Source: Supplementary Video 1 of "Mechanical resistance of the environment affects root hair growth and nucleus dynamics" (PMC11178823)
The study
The authors culture Arabidopsis thaliana seedlings in a microfluidic-like device, a shallow channel (250 µm high) filled with agar medium, and film root hairs over long periods. By using gels of different agar concentration, and so different stiffness, they test whether the mechanical resistance of the surroundings matters for root hairs and for the position and movement of their nuclei.

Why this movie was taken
It is an example of the basic recording, in 1% (w/w) agar made with half-strength MS medium; no drug is mentioned. The seedling expresses pSUN1:SUN1-GFP, a protein of the inner nuclear membrane used to locate nuclei. There is one panel: brightfield (grey) with the GFP fluorescence laid over it (shown in cyan). The main root and the root hairs, tubular outgrowths of single epidermal cells, are in view. Images were taken every 10 min with a 20x objective; the printed clock runs from 0 to 290 min. Scale bar 150 µm.

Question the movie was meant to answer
What do the root, its root hairs and the GFP signal do over time in 1% agar, and where?

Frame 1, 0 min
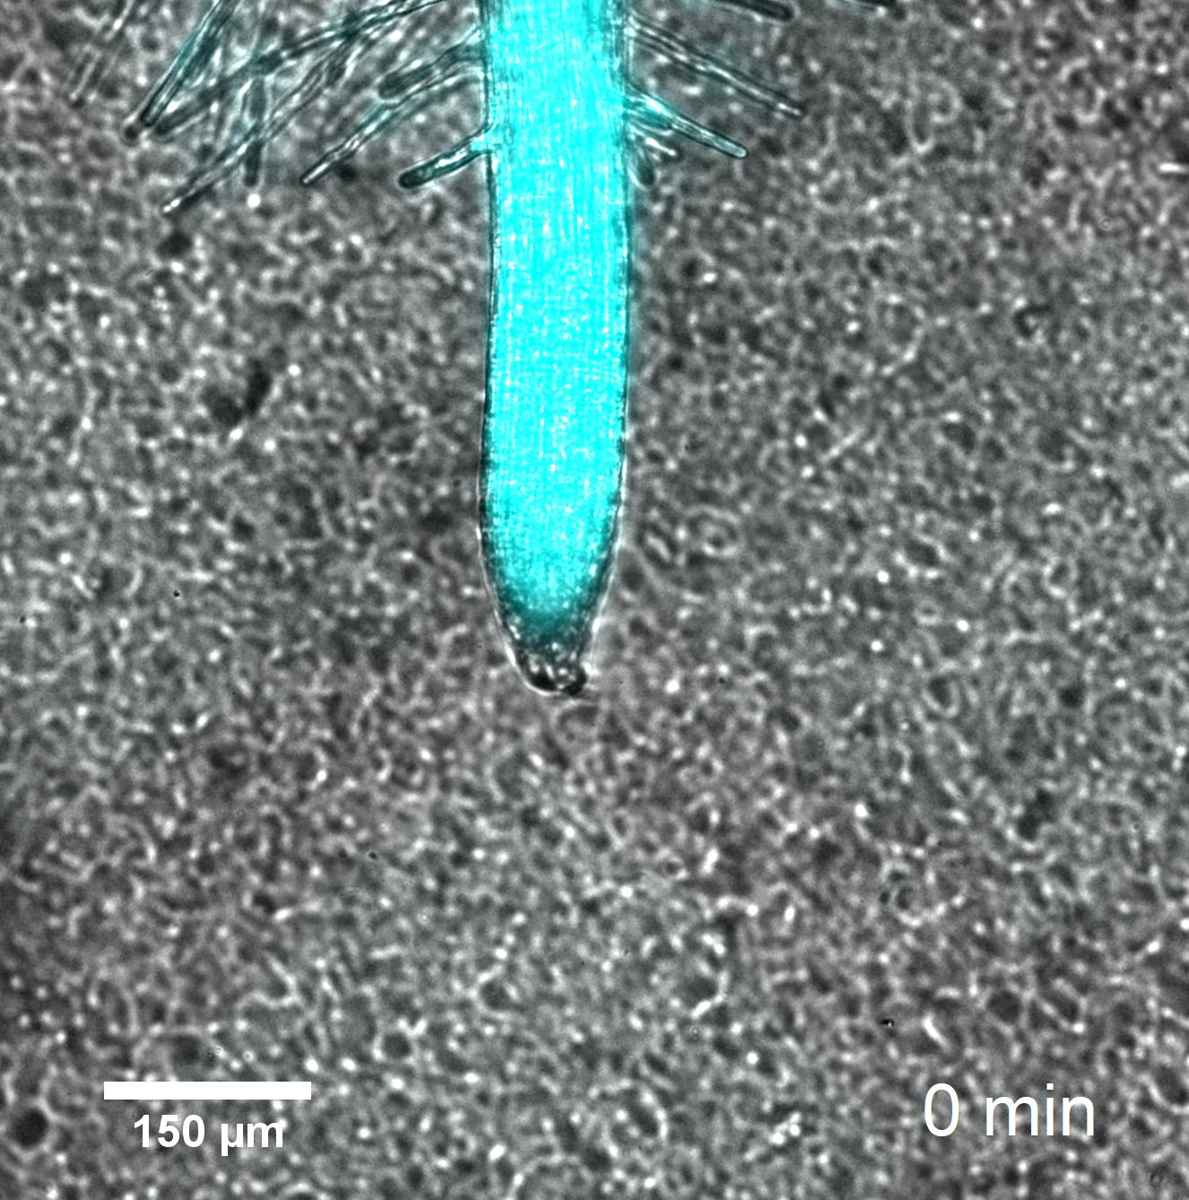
This is the growing end of an Arabidopsis primary root in 1% agar. Such roots advance because meristem cells behind the cap divide and their descendants elongate, pushing the tip through the gel. Elongation then stops, and hair-forming epidermal cells put out root hairs. Each hair is one cell: turgor drives expansion, while vesicle delivery of membrane and soft wall material confines it to the apex. In other work, the nucleus enters the hair and follows the growing apex at a distance, carried by actin. SUN1 sits in the inner nuclear membrane and, with its outer-membrane partners, links the nucleus to the cytoskeleton, so SUN1-GFP outlines nuclei. The experiment asks whether gel resistance alters hair growth and nuclear position.

The root points straight into undisturbed gel and already shows its developmental gradient. About 400 µm of flank behind the tip is hairless, then hairs appear, short nearest the tip and reaching roughly 250 µm farther back, as expected if older cells have grown longer. SUN1-GFP is intense through the root body, where many stacked cells merge into a near-saturated signal, and fades in the outermost cap. Hairs carry much weaker signal, and single nuclei are hard to distinguish at this scale. Growth cannot be judged from one frame.

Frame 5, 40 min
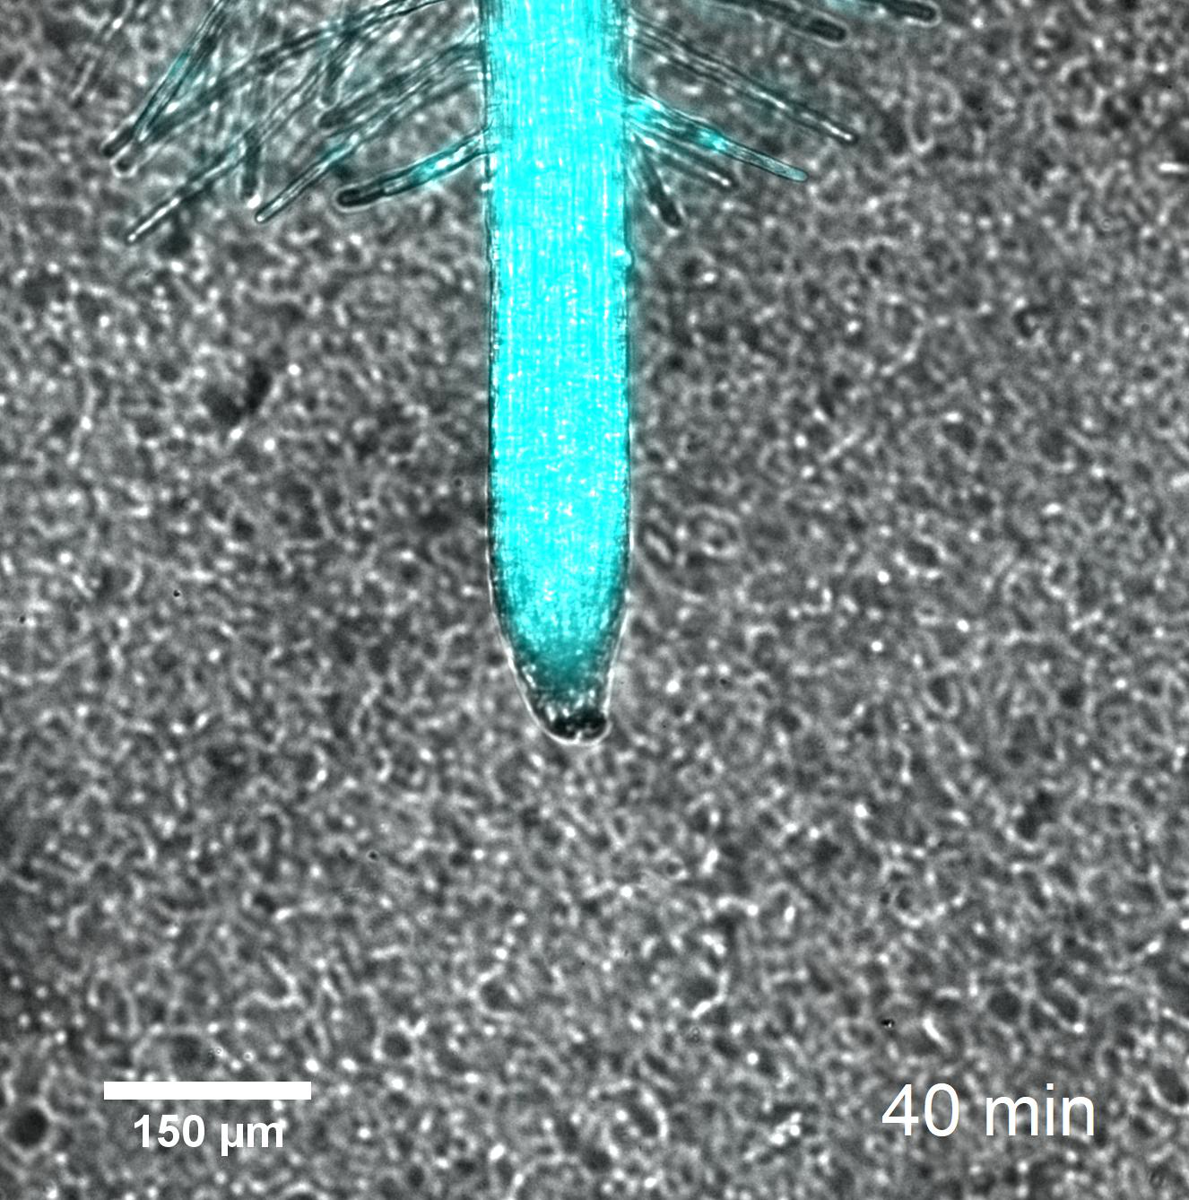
The root is pushing forward while its hairs extend sideways from flanks that now stay put. The tip advances about 35–40 µm in 40 min, roughly 1 µm/min, yet the hair bases hardly move, so the added length must come from cells ahead of the hair zone. Several hairs lengthen by about 35–50 µm, with their older shafts keeping their width, as expected if new wall is added at the apex.

The first sign of nuclear entry appears in the youngest hair on the left flank: a SUN1-GFP patch at its base moves well into the shaft while the apex advances, staying roughly 60–70 µm behind it. A similar spot moves outward in a hair on the opposite flank. These are probably nuclei drawn along by actin, though actin is not labelled here.

On the right flank, a small bulge emerges about 350 µm behind the tip, probably a newly initiating hair, extending the hair zone tipward as younger cells mature.

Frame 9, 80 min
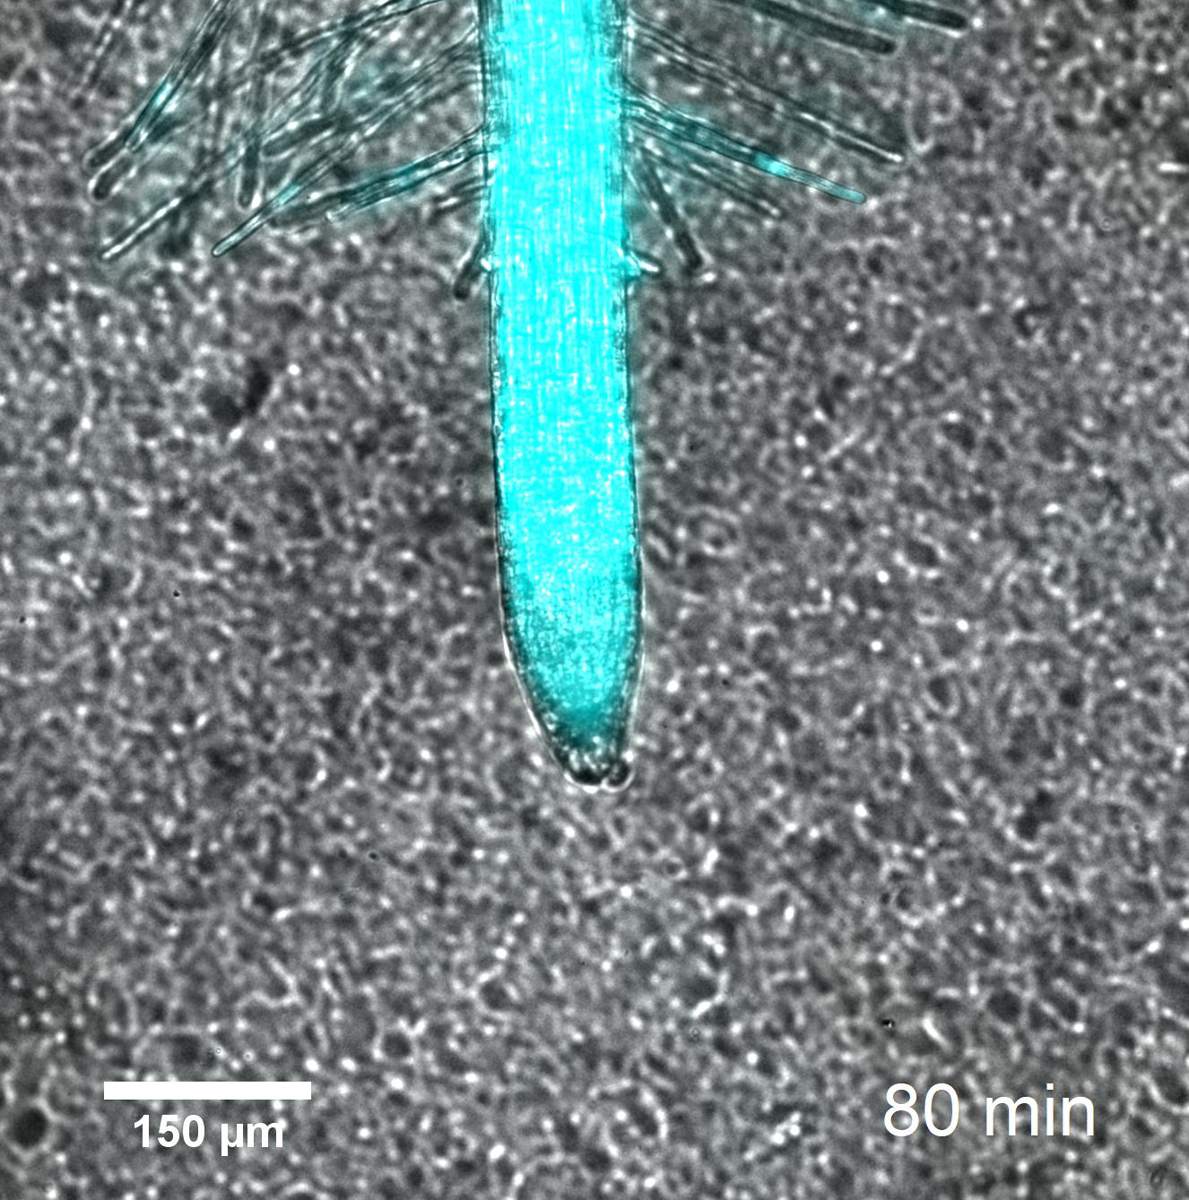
The young epidermal cells just behind the elongation zone have committed to tip growth, so the hair zone is following the root tip. The bulge on the right flank was indeed a hair initiating: it stays a low bump until about 60 min, then becomes a short tube. A new cell on the left flank bulges at about 50–60 min and reaches about 30–35 µm by 80 min, so initiation passes quickly into roughly 1 µm/min elongation. A second left-flank bulge appears beside its base at about 70–80 min, so neighbouring cells are starting almost together.

In the bright hair on the right, the apex and its SUN1-GFP spot both move outward about 45 µm, keeping some 70–75 µm between them. Other work gives 77 ± 15 µm for nuclei in growing Arabidopsis hairs (PMC3982112), so this is probably the nucleus tracking the apex rather than drifting freely; transport is probably actin-based.

The root tip advances about 30 µm and drifts some 15 µm sideways while the hair bases stay anchored, so the slight bend forms ahead of them. Uneven elongation or deflection by the gel could cause it.

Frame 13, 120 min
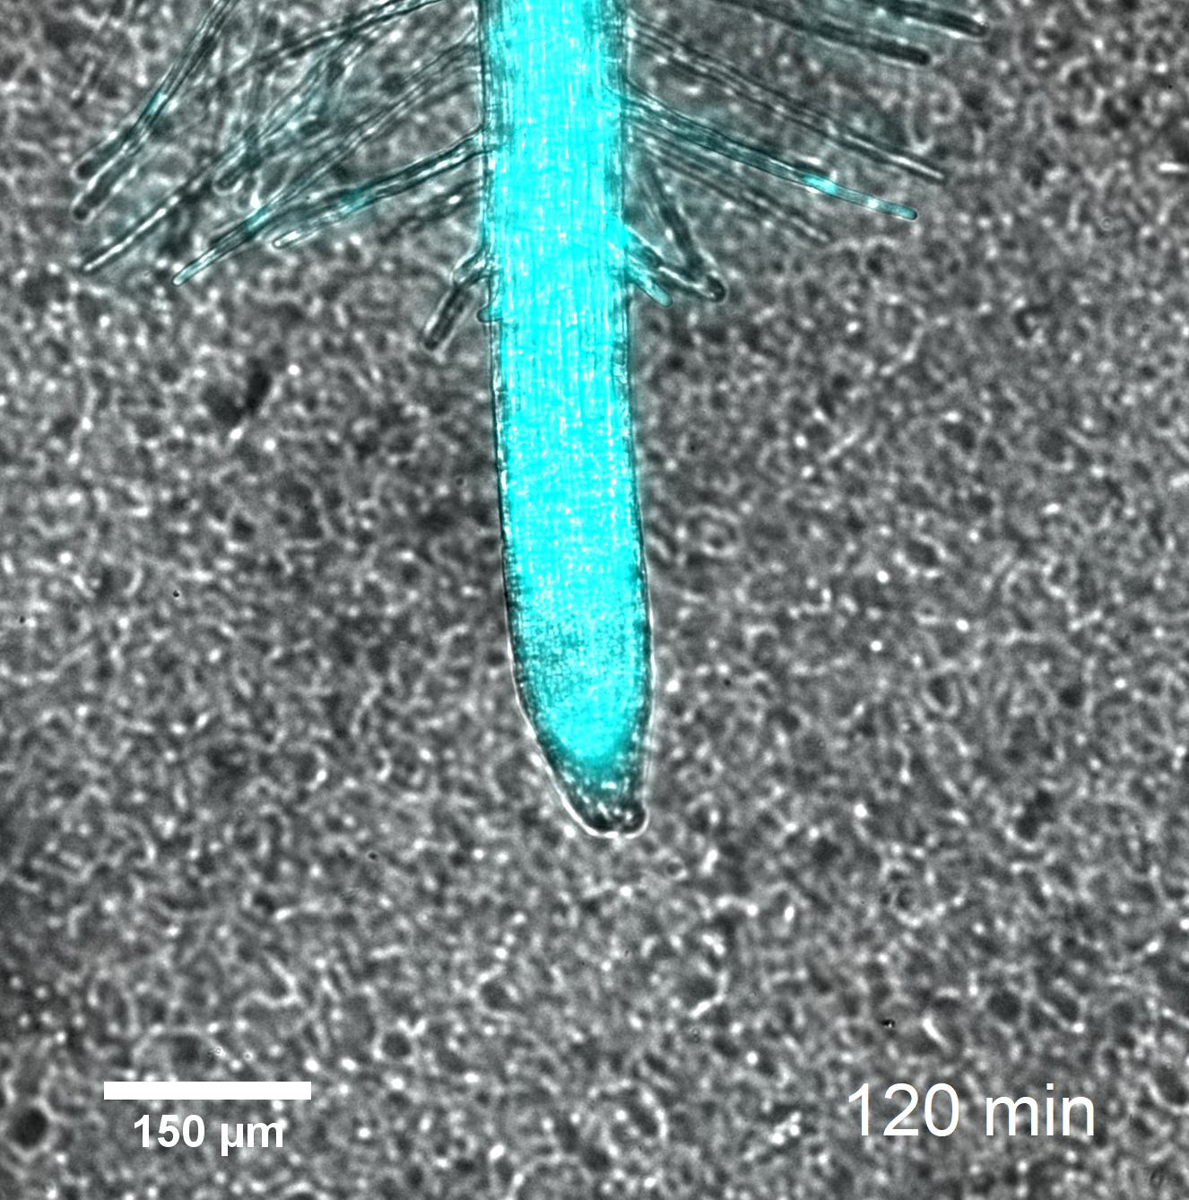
Hair initiation keeps pace with root growth, so the hairless zone stays roughly constant in length. The tip advances another 35 µm or so, and a new left-flank epidermal cell bulges at about 110 min, some 370 µm behind it. The second left bulge becomes a tube. On the right, two more hairs emerge beside the first tube from about 90 min: one appears dark, the other is filled with diffuse SUN1-GFP and has no resolved nucleus. Several neighbouring cells have thus started within about an hour, as expected if position along the developmental gradient sets the timing.

In the bright right-flank hair, apex and SUN1-GFP spot each move outward about 38 µm and remain about 70 µm apart, which favours active positioning relative to the apex. In an older left-flank bundle, a SUN1-GFP spot that had been moving outward stops advancing at about 100 min. One hair of that bundle has stopped elongating by then, so its nucleus may have lost its cue to follow.

SUN1-GFP brightens steadily in the first 100 µm behind the root tip, leaving a sharper border with the dim cap. Higher expression in the distal meristem is possible, but the tip shifting in focal depth could explain it.

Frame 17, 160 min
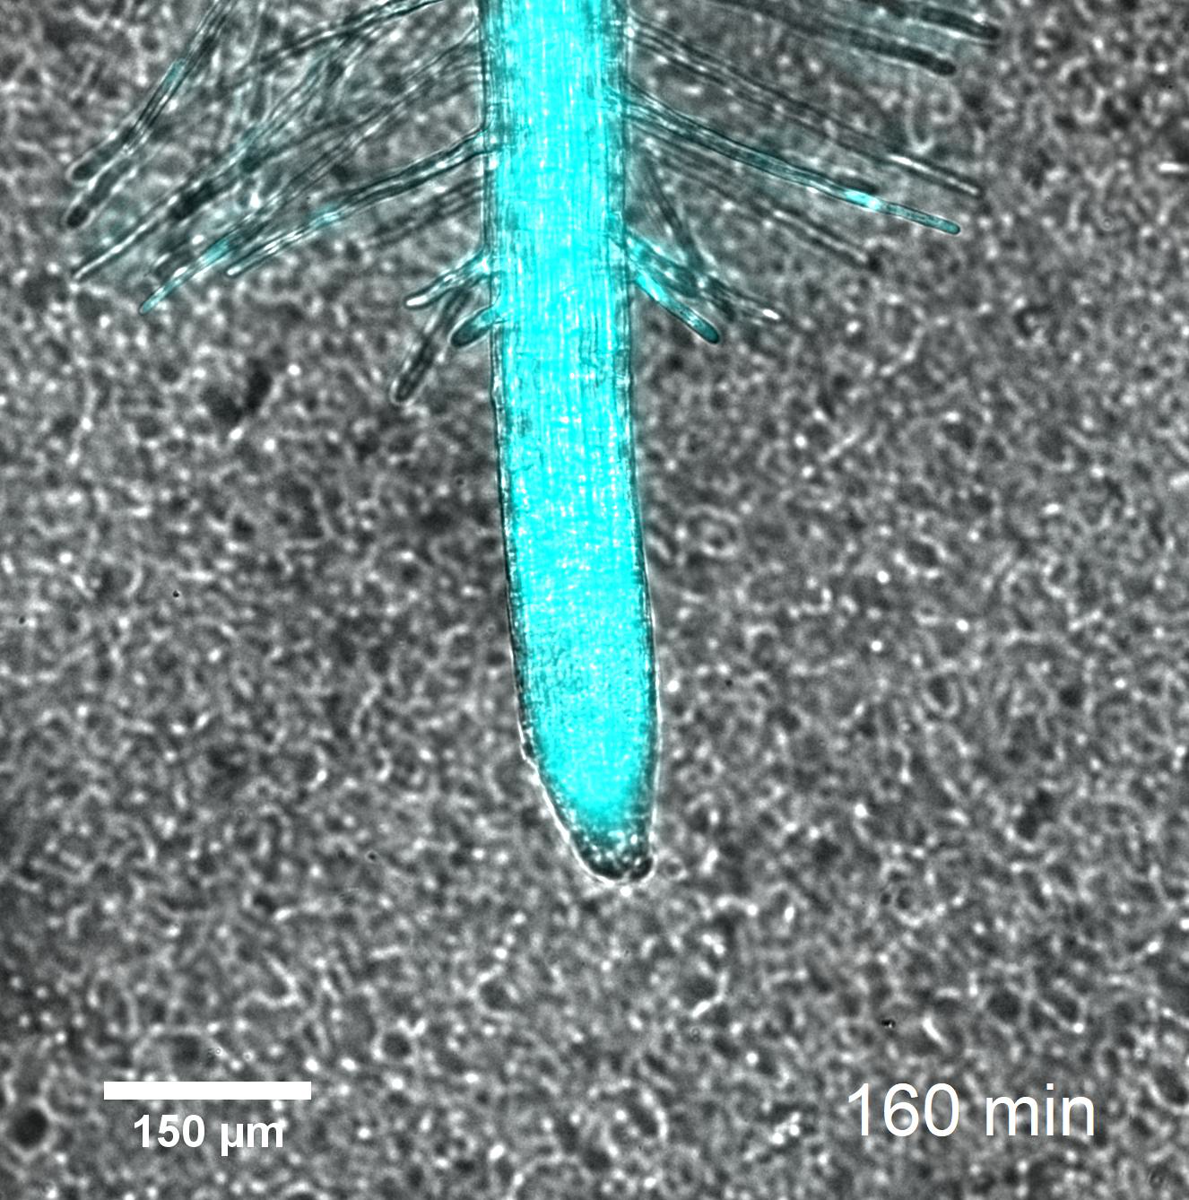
The root tip continues at roughly 0.9 µm/min (about 35 µm), but hair growth now clearly differs with age. Young hairs just behind the hairless zone add about 40–50 µm, while several of the oldest gain only about 10 µm. This probably reflects declining apical vesicle delivery and wall loosening as hairs mature, although growth out of the image plane could hide some extension.

The nuclei appear to separate by age too. In the old left-flank bundle the SUN1-GFP spot now reverses and moves about 25 µm back toward the hair base. In other work the Arabidopsis nucleus moves back and forth once a hair is mature (PMC13200780), so this is probably a nucleus released from a hair that has stopped; overlapping shafts leave its hair uncertain. In the SUN1-filled young right-flank hair, by contrast, a patch has moved into the shaft, some 60 µm behind the apex, strengthening the case for nuclear entry. The bright older hair extends about 30 µm and its spot again follows at roughly 70 µm.

The bulge on the left flank is now a short tube, confirming hair initiation. No younger hair is clear ahead of it, so the hairless zone has lengthened slightly, to about 400 µm.

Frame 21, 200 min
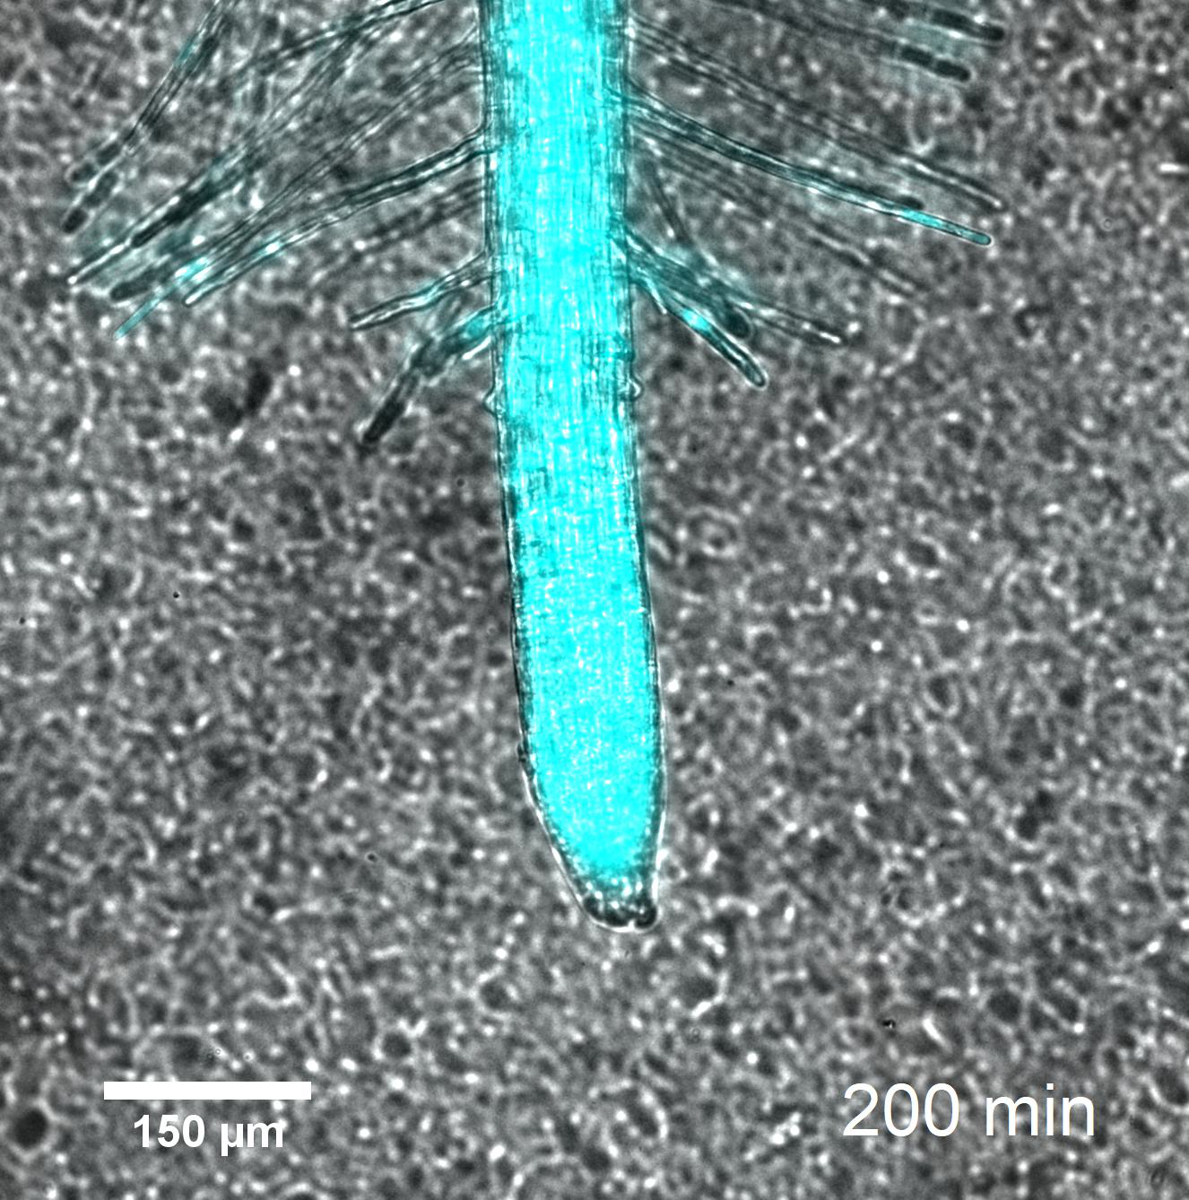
Two more epidermal cells have now begun hair outgrowth, one on each flank and almost level with each other, so the pause in initiation has ended. The right bulge appears by about 180 min and the left by 190–200 min, both roughly 380 µm behind the tip. The tip has advanced another 36 µm or so, and this matching distance again suggests that cells start hairs when they reach a set developmental stage.

The young hairs extend by about 40–45 µm. In one on the right, the SUN1-GFP patch advances with the apex, now some 70 µm behind it. A bright patch also appears at the base of the youngest left-flank tube by 180 min, probably a nucleus entering, though overlapping hairs obscure it.

The older bright hair slows to about 25 µm, yet its SUN1-GFP spot moves some 40 µm, narrowing the gap to roughly 50 µm. The spacing is therefore not rigid: nuclear transport, probably actin-based, may be lagging behind the slowdown at the apex.

